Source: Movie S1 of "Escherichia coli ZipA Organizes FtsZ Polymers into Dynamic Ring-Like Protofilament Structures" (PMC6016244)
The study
The authors use E. coli genetics, electron microscopy and fluorescence imaging of purified proteins on lipid surfaces to test how ZipA, a protein that tethers FtsZ to the membrane, affects the arrangement and dynamics of FtsZ polymers. FtsZ is a tubulin homologue that polymerises with GTP.

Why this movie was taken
It is a cell-free experiment. A supported bilayer of E. coli polar lipids carries a low density of sZipA (soluble ZipA, without its transmembrane region), held by its His tag to nickel-chelating lipids (0.5% of the lipid). FtsZ labelled with Alexa Fluor 488 (green) is added, then GTP (2 mM in the methods) to start polymerisation. FtsZ is at 1 µM; sZipA is given as 1 µM in the figure legend but 0.5 µM in the methods. Single panel, confocal microscopy; green shows where FtsZ is. sZipA is not shown. No clock or scale bar is visible in the frames checked; the frame interval, pixel size and exact moment of GTP addition are not stated.

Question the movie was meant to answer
With GTP, how is FtsZ arranged on a bilayer with sparse sZipA, and does this arrangement change or move over time?

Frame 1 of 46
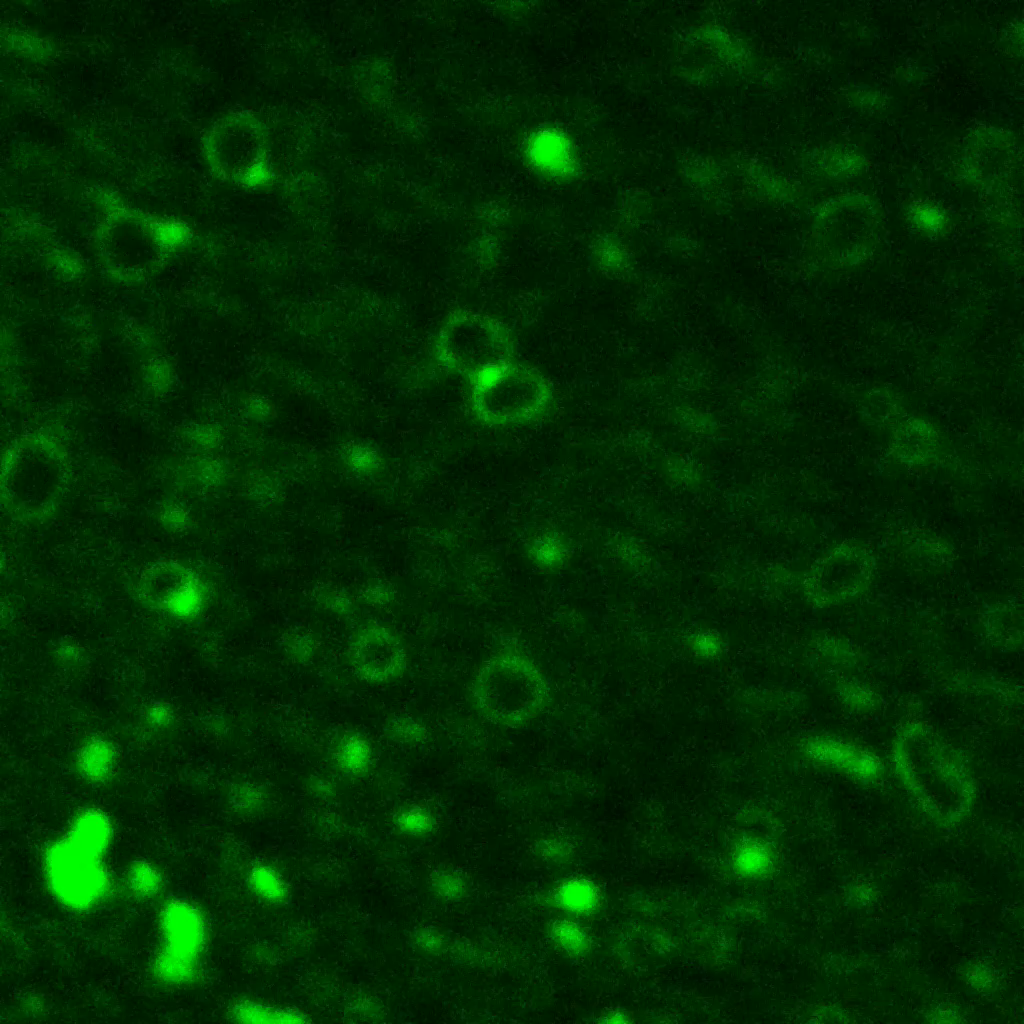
FtsZ has no membrane anchor of its own. In E. coli, ZipA and FtsA bind its C-terminal tail and hold its polymers against the inner membrane, where they form the division ring. Here sparse sZipA, fixed by its His tag to nickel lipids, stands in for the anchor. FtsZ joins head to tail when it binds GTP, and hydrolysis weakens the contacts between subunits. Other work shows that filaments can therefore treadmill, gaining subunits at one end and losing them at the other. On bilayers with FtsA, or with FtsZ carrying its own membrane-targeting sequence, such filaments organise into swirling rings (PMC5979038). With ZipA as tether, earlier studies disagree: one found a dynamic network of curved filaments, another a static mesh (PMC7320174). This experiment asks what sparse ZipA permits.

FtsZ is already unevenly distributed: the Alexa 488 label sits in scattered spots, a few very bright clumps and about a dozen closed rings with dark centres, some oval and two touching. The flat bilayer between them is about as dark as the ring centres, so it probably holds little FtsZ yet. The rings could be curved filaments or thin bundles closing on themselves, but FtsZ coating small attached vesicles would look similar, and would not need GTP, because FtsZ-GDP also binds ZipA on lipid-coated beads (PMC5651908). The clumps are probably aggregates or protein on lipid deposits. There is no extended filament network. Because the moment of GTP addition is unknown, this may not be a pre-GTP baseline, and one frame cannot show turnover or rotation.

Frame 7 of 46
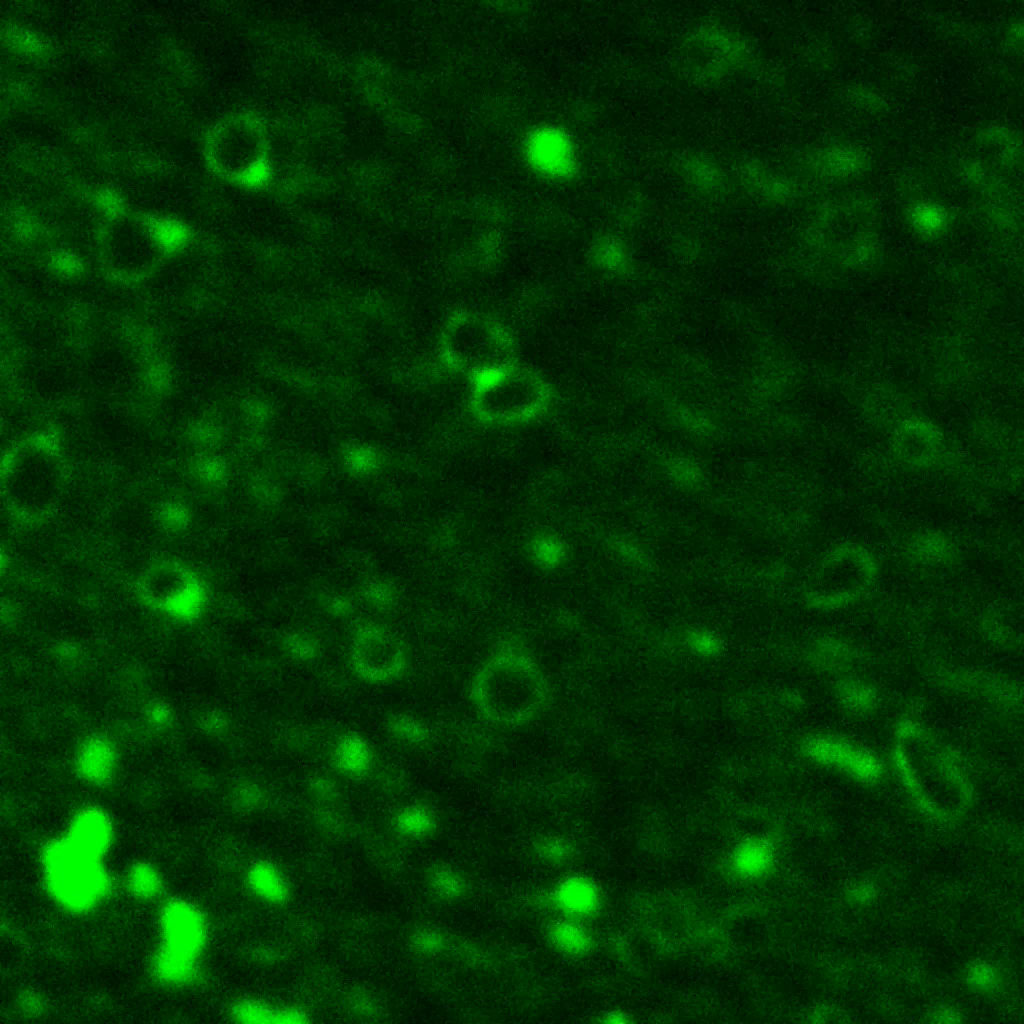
FtsZ begins to build up on the flat bilayer while it is rearranged locally in some rings. Signal between the rings rises by about one sixth, whereas the ring centres stay as dark as before. That contrast points to FtsZ arriving on the open bilayer, as expected if GTP-driven assembly gives it many weak contacts with sparse sZipA, and argues against a simple increase in brightness. A focal plane settling toward the bilayer could still contribute.

Most rings keep their place and diameter, but the label around them becomes less even. The small ring below centre now looks like a cup, the elongated ring is brighter along one side than the other, and a large faint ring breaks into patches. A tiny ring beside another small one has gone, and the ring next to a bright spot has nearly vanished. Subunits exchanging or filaments sliding along a curved path could cause this, but so could vesicles detaching or shifting in focus. The clumps are too bright to judge for bleaching, since their centres are saturated. No consistent direction of rotation is evident, so treadmilling is not established.

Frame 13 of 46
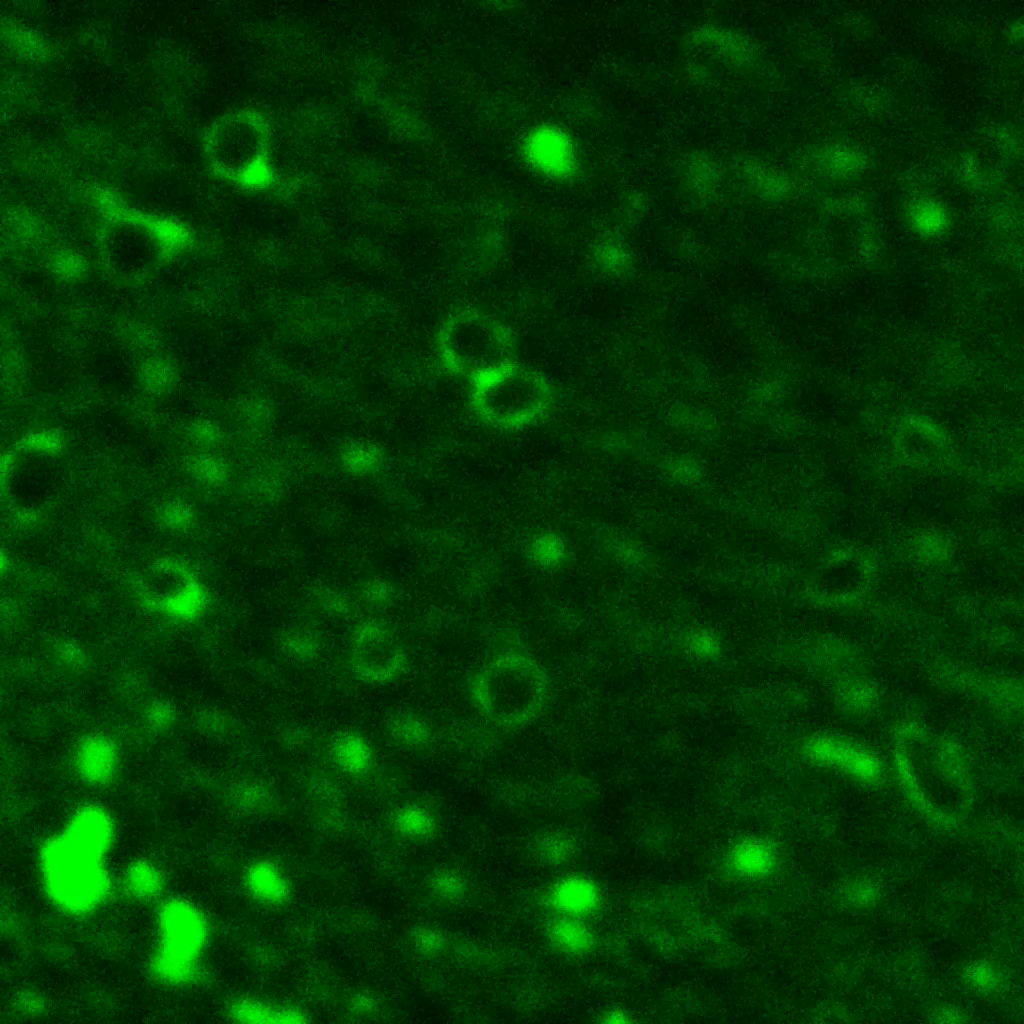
FtsZ stays in the same set of rings over this interval while more of it collects on the bilayer around them. The surface signal climbs by roughly another tenth and the ring centres do not follow, so the open bilayer is gaining FtsZ that the centres exclude. The new signal is diffuse and streaky, with no resolved filaments or bundles joining the rings.

The touching pair, the round ring below centre and the elongated ring keep their positions and sizes. Label shifts only modestly around some rims: the upper-left ring attached to two bright spots gains FtsZ along its upper edge as its lower arc dims, and the oval ring at right stands out less, mainly because the surface around it is filling in. These small changes could reflect subunit exchange within curved polymers, but noise and slight focus changes could produce similar variation. Such stable, closed outlines fit FtsZ-coated vesicles as well as polymer rings. No bright segment travels steadily around a ring, so directional treadmilling remains unshown.

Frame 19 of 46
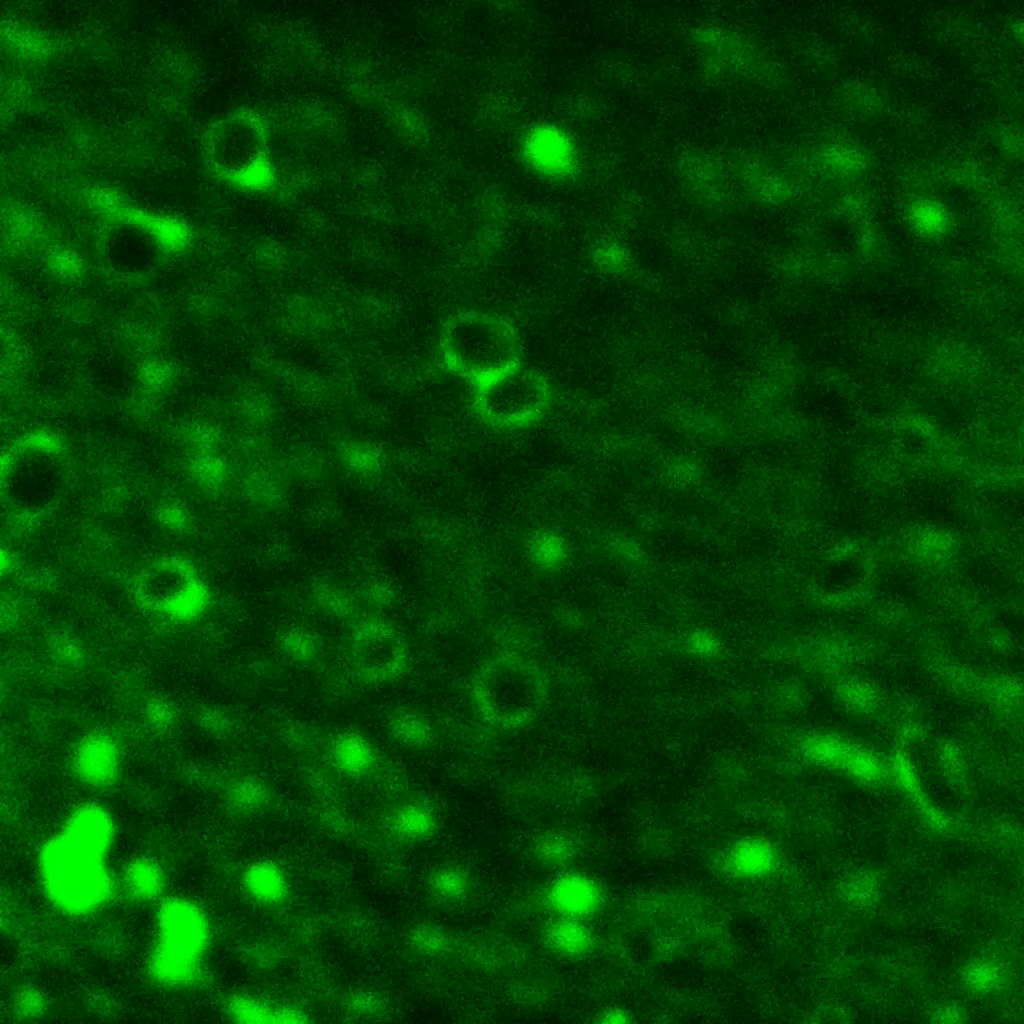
FtsZ on the flat bilayer rises by about a fifth, most of it in the last two frames, while the ring centres stay dark. Recruitment that quickens like this could come from polymers that lengthen and so hold more sZipA at once, but an uneven frame interval or a small focus change could also make it look sudden.

Several rims therefore lose contrast without losing much FtsZ. The round ring below centre keeps its diameter and rim brightness, only blending more into its surroundings, and FtsZ is increasingly concentrated along its lower left side. The small ring at right is reduced to a faint arc, and the faint ring near the top right keeps FtsZ mainly on one side. In the elongated ring, FtsZ strengthens along the nearly straight side facing the neighbouring short rod as the opposite side weakens, and the gap between rod and ring begins to fill. Filaments reaching across or associating laterally could do this, as could two coated membranes coming into contact. The touching pair stays in contact. No bright segment circulates around a rim, so the changes show recruitment and redistribution, without directional treadmilling.

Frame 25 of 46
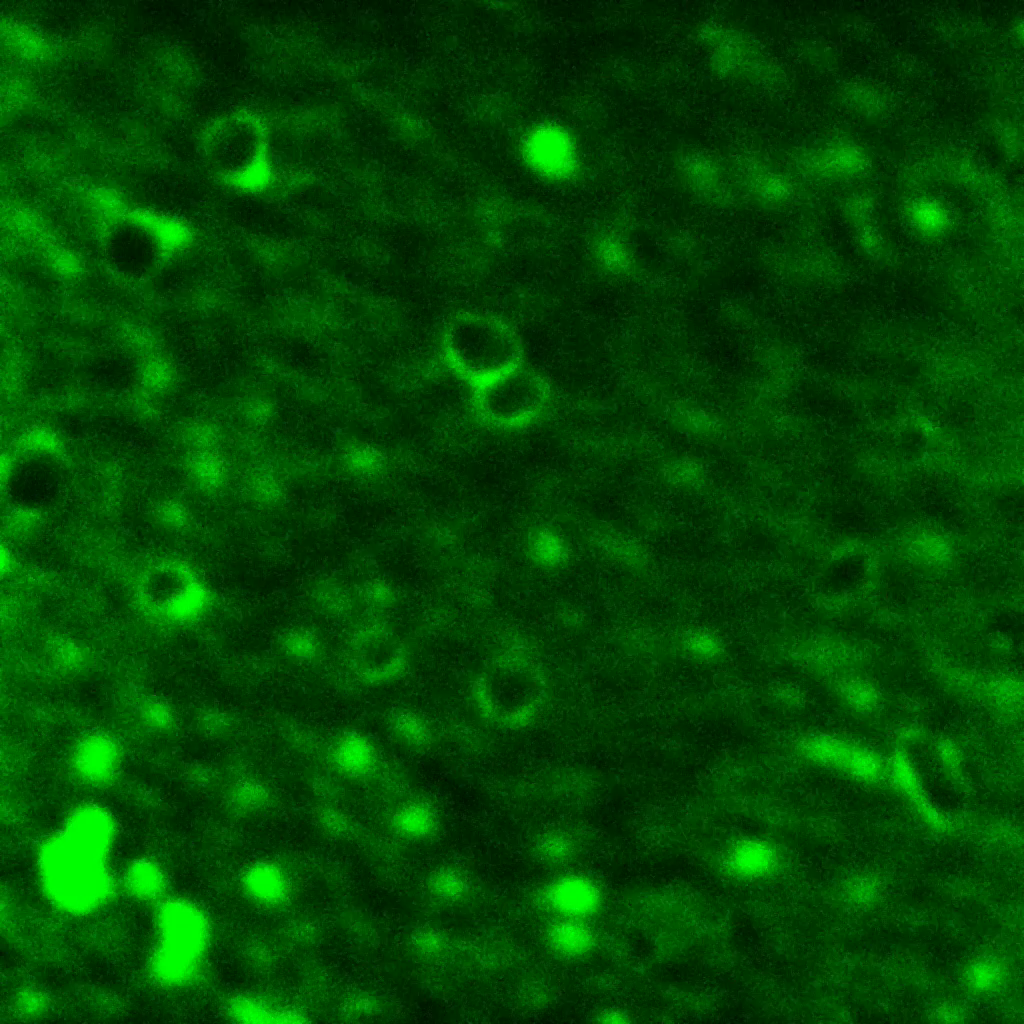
FtsZ reaches a temporary plateau on the bilayer: the surface signal rises by about a tenth at the start of this interval, then holds steady. Binding and release there may have come close to balance, or the available sZipA may be nearly occupied. Most main rims are at or near their brightest as well, so FtsZ is not being taken from them at this stage.

The touching pair keeps its shared contact, and the ring fused to a bright spot stays brightest at that spot. The small ring below centre keeps its lower arc while its upper rim thins. The rod and the elongated ring now meet, and FtsZ thickens at the contact.

Several ring centres, especially near the left edge, are now clearly darker than the surrounding surface. They have not lost FtsZ; the bilayer around them has gained it. A vesicle whose lumen and contact area exclude the protein, or a gap in the bilayer edged by FtsZ, would behave this way. Polymer rings that keep their own centres clear remain possible.

Subunits could still exchange without altering these outlines, since uniform labelling hides balanced turnover. No bright segment circulates, and no bundle network forms.

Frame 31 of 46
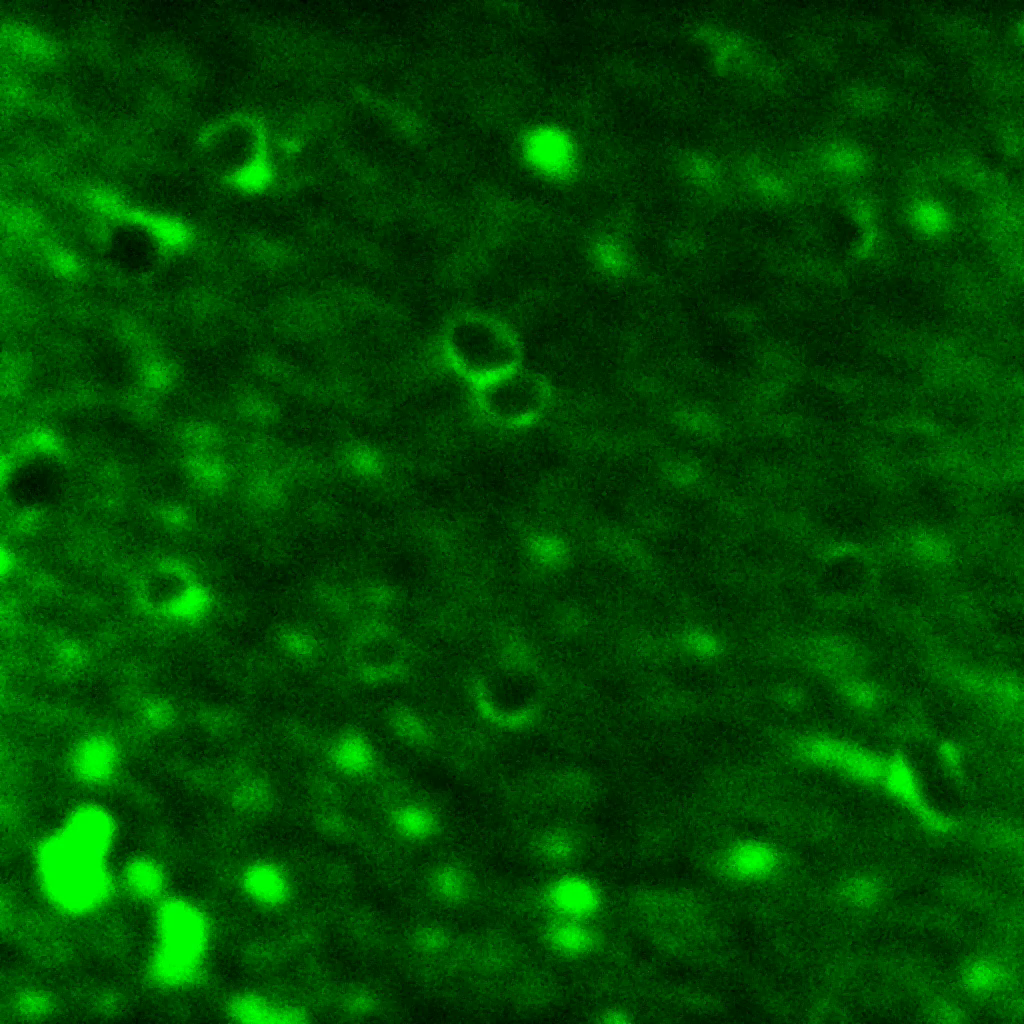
FtsZ is now lost from one side of several rings, so closed outlines become open arcs. The round ring below centre loses its upper rim over successive frames and remains a cup. The uppermost ring on the left opens at its lower left, while FtsZ persists at its bright spot, and the lower rim of its neighbour disappears into the surface. The oval ring at right fades again. The surface signal is nearly steady during this interval, so these rims are losing FtsZ or leaving focus, rather than merely being masked by a filling bilayer.

A compact FtsZ particle appears abruptly beside the uppermost ring and stays there, which looks like an aggregate or vesicle landing from solution.

FtsZ also accumulates where the elongated ring meets the adjacent short rod. The two now form a nearly continuous bent strand, as the ring's far side weakens. Subunit exchange, filament sliding or lateral association could produce this, but a vesicle tilting or flattening could too. The touching pair keeps its outline, although its contact and lower ring dim slightly, so a small general focus change cannot be excluded. The remodelling is local, and no segment circulates, so treadmilling is not demonstrated.

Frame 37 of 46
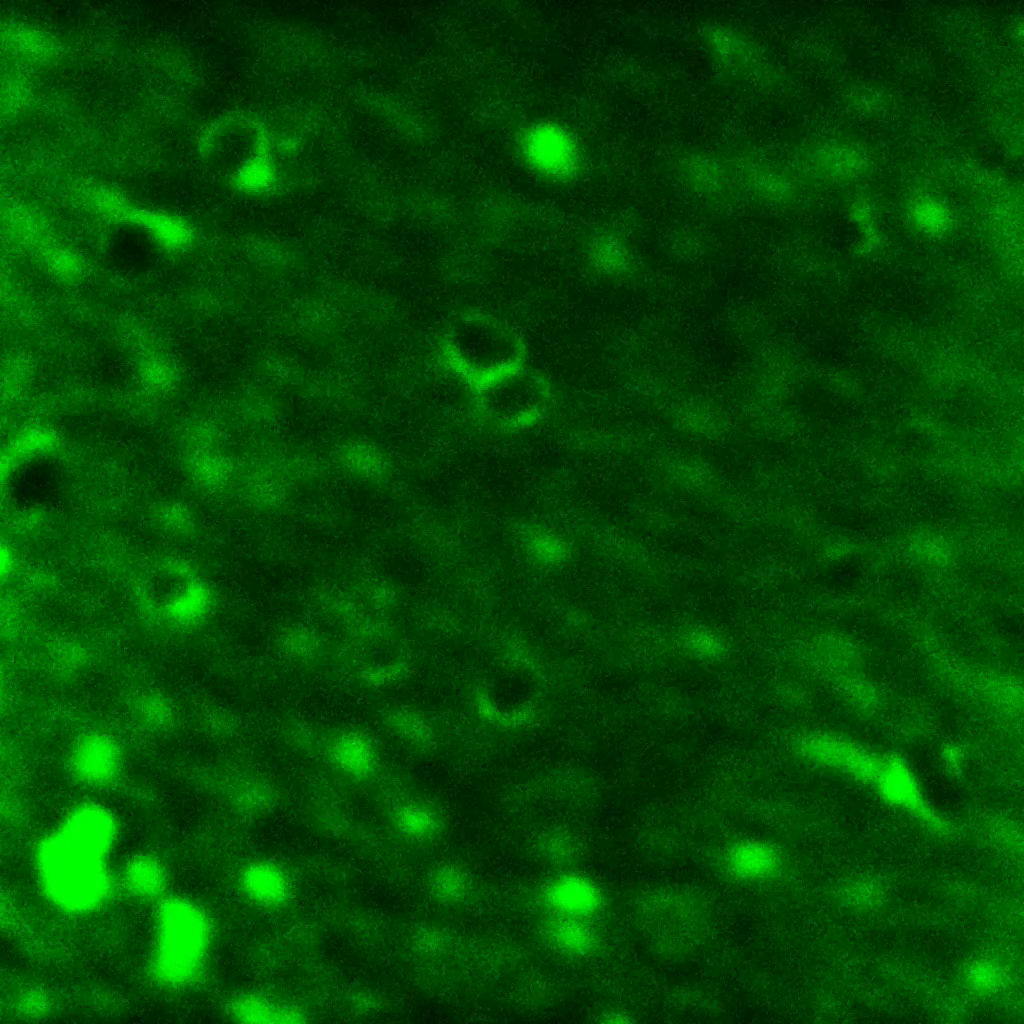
FtsZ keeps leaving thin rims while the bilayer signal holds steady. Most rims dim by roughly a tenth, including both rings of the touching pair, and the gaps that opened earlier do not close. The round ring below centre remains a cup, with only a flicker of label along its right side, and the uppermost ring on the left remains an arc attached to its bright spot, its left arm slightly longer than before. Many smaller spots dim a little too, so mild bleaching or a slight focus shift may add to any true loss of subunits. A bilayer exchanging FtsZ with solution would hide such bleaching.

The oval ring at right loses most of its outline early and keeps only a short cap of FtsZ over a dark core. If a polymer ring had cleared that core, it should refill as the rim goes; its persistence favours a vesicle or bilayer gap that excludes FtsZ.

At the bend of the strand, FtsZ gathers gradually into a rounder, brighter node while the outer arm thins. Filaments bundling or sliding toward the junction could do this, as could a deforming vesicle. No segment circulates around any rim, so treadmilling remains unshown.

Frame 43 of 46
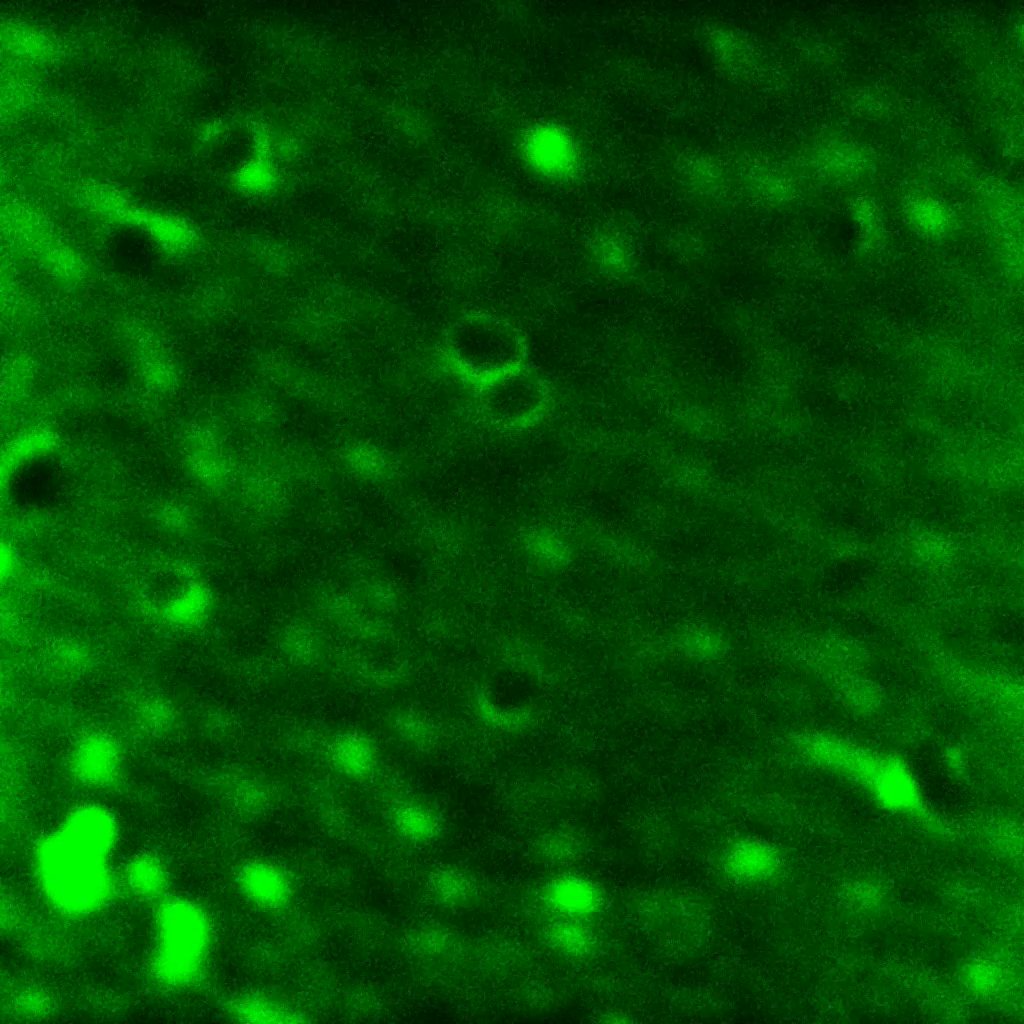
FtsZ rises slowly again on the open bilayer while its thinnest rims keep fading into that layer. The small cup left of the round ring below centre gradually loses most of its lower arc, and the uppermost ring on the left thins along its top, leaving a patch at the upper left and the side joined to its bright spot. At the oval ring on the right, even the short cap fades, yet the dark core remains, which again favours a vesicle or bilayer gap that excludes FtsZ over a ring that clears its own centre. Most other rims hold their FtsZ, so part of their apparent weakening is the brighter surface around them.

At the bend of the strand, the node broadens slightly as the outer arm dims further, continuing the earlier trend. Filaments gathering laterally into a bundle could do this, but so could membrane deforming under an FtsZ coat. The touching pair stays joined, with label more even around its lower ring. Thin rims are the structures most sensitive to small focus changes, so not every loss need be disassembly. Still no segment circulates, and no bundle network forms, so the movie shows slow local remodelling and surface recruitment without evident treadmilling.

